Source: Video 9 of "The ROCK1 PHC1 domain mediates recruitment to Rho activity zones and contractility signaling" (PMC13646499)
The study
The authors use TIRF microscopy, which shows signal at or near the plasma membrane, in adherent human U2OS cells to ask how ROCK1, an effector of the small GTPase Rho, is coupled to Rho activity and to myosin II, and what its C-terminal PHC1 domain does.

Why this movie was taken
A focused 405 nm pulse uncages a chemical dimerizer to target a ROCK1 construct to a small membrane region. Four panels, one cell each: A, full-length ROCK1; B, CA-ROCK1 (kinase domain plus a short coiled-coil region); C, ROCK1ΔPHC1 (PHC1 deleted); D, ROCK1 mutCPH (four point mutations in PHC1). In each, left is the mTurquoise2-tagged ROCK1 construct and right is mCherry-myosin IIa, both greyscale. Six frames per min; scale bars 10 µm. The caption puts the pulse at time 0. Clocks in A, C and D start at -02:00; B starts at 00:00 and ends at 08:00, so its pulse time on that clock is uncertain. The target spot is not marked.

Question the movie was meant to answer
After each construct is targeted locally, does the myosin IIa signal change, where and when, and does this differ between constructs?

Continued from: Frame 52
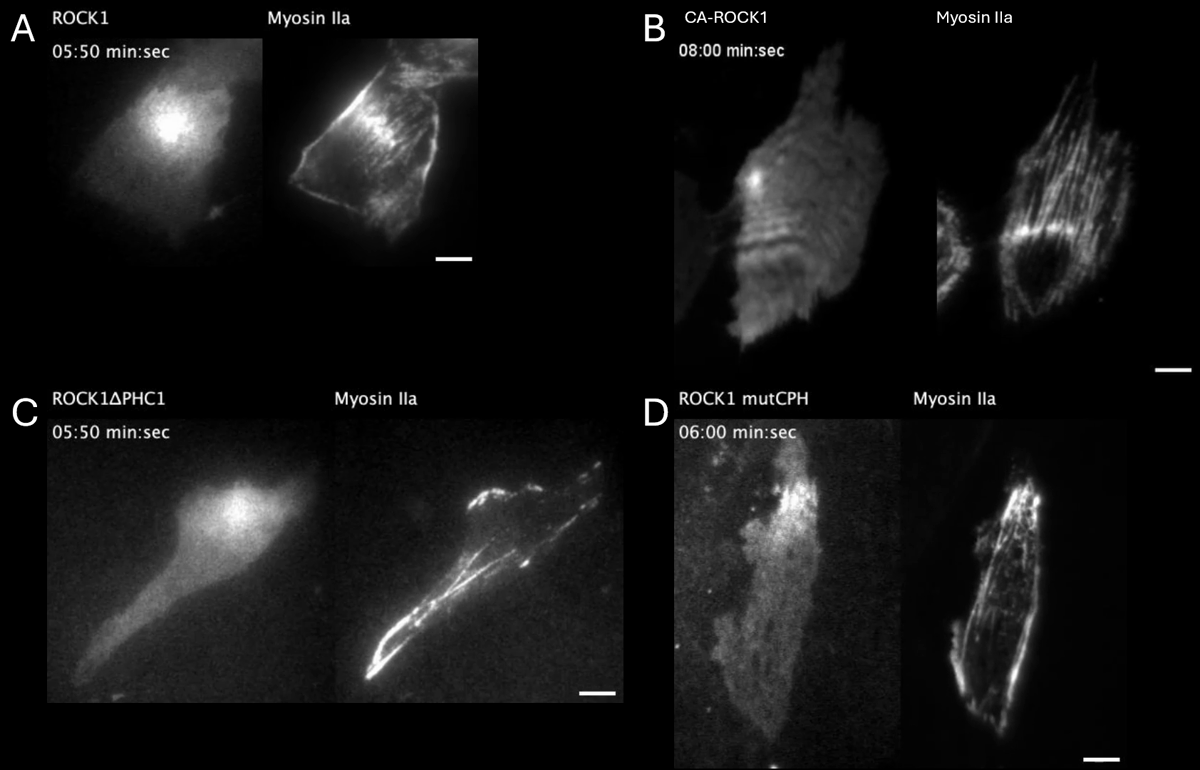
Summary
ROCK1 activates myosin IIa by favouring light-chain phosphorylation, which from other work promotes assembly of contractile filaments. Before targeting, full-length ROCK1, ΔPHC1 and mutCPH were diffuse, and myosin lay mainly in edge bundles or fibres. CA-ROCK1's cell was already packed with striated fibres.

Capture began at about time 0, and all four kinases had gathered locally by 00:50 (CA-ROCK1 from about 02:20 on its own clock, just after a small spot of myosin signal was lost, probably bleached by the pulse). Myosin IIa then rose under two constructs. Under full-length ROCK1, filaments became distinct by 00:50 and formed a cluster by 02:00, with nearby fibres bent toward it; the signal reached about 3.6 times baseline and was still creeping up at 05:50. Under mutCPH, myosin rose from about 00:30, condensed into strands and foci at the narrow end, and levelled off at about four times baseline from 03:40 to 06:00. Activation, assembly and contractile flow could all contribute.

ΔPHC1 remained over myosin-poor membrane to 05:50, and CA-ROCK1's cell showed no local gain to 08:00 beyond partial refilling of the dark spot. No cell contracted as a whole after the pulse.

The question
The movie answers clearly for these four cells. Full-length ROCK1 increases myosin IIa at its patch: compare 00:00 with 02:00, 04:10 and 05:50. MutCPH does so to a similar extent: compare 00:00 with 02:00, 03:00 and 06:00. Its zone remodelled before the pulse, but its myosin level there varied by only about a tenth. ΔPHC1 shows no detectable local gain at 02:00, 04:10 or 05:50 despite strong recruitment, and neither does CA-ROCK1 between 02:20 and 08:00.

The constructs therefore differ, but not simply by whether PHC1 is intact. Point-mutated PHC1 still permits the response, while deleting PHC1, or leaving only the kinase and a short coiled coil, goes with none. This would fit a need for the full-length spacer or for another function of PHC1 in placing the kinase near myosin; for ROCK2, shortening the coiled coil abolished stress-fibre support without loss of kinase activity [PMC4686654]. One cell each, unequal starting networks and patch sizes, and no direct readout of kinase activity prevent a firm conclusion, and ΔPHC1's patch lies where actomyosin was sparse from the start.

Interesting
1. As the full-length cell builds its cluster, its far corner meshwork and one far edge dim (00:00 to 05:50), while the opposite edge and the edge beside the patch brighten. Uniform bleaching would not give this pattern. The total myosin signal on the adherent face rises by about a third, so cytosolic myosin probably also contributes. Photoconvertible myosin, with bleaching controls, would test redistribution.

2. The mutCPH cell extends a lobed protrusion from one side, just behind the kinase-rich zone, from a small bump at 00:00 to a clear lobe at 03:00 and 06:00, and faint myosin appears inside it. A link to targeting is doubtful, because membrane beyond the tip was already advancing before the pulse. Local contraction could also push or permit it. Repeated targeting at quiet edges, with an actin marker and a recruited kinase-dead control, would separate these.

3. CA-ROCK1's patch stays compact, about 5.5 µm across, to 08:00, while the full-length and ΔPHC1 patches reach about 14 to 17 µm and mutCPH about 11 µm. CA-ROCK1 may be less mobile, but only its cell shows a sharp, probably bleached spot (about 2.4 µm), so its pulse may have been more tightly focused or stronger. Confidence is low. Photobleaching recovery of each construct under matched pulses, with and without actomyosin disruption, would test mobility.

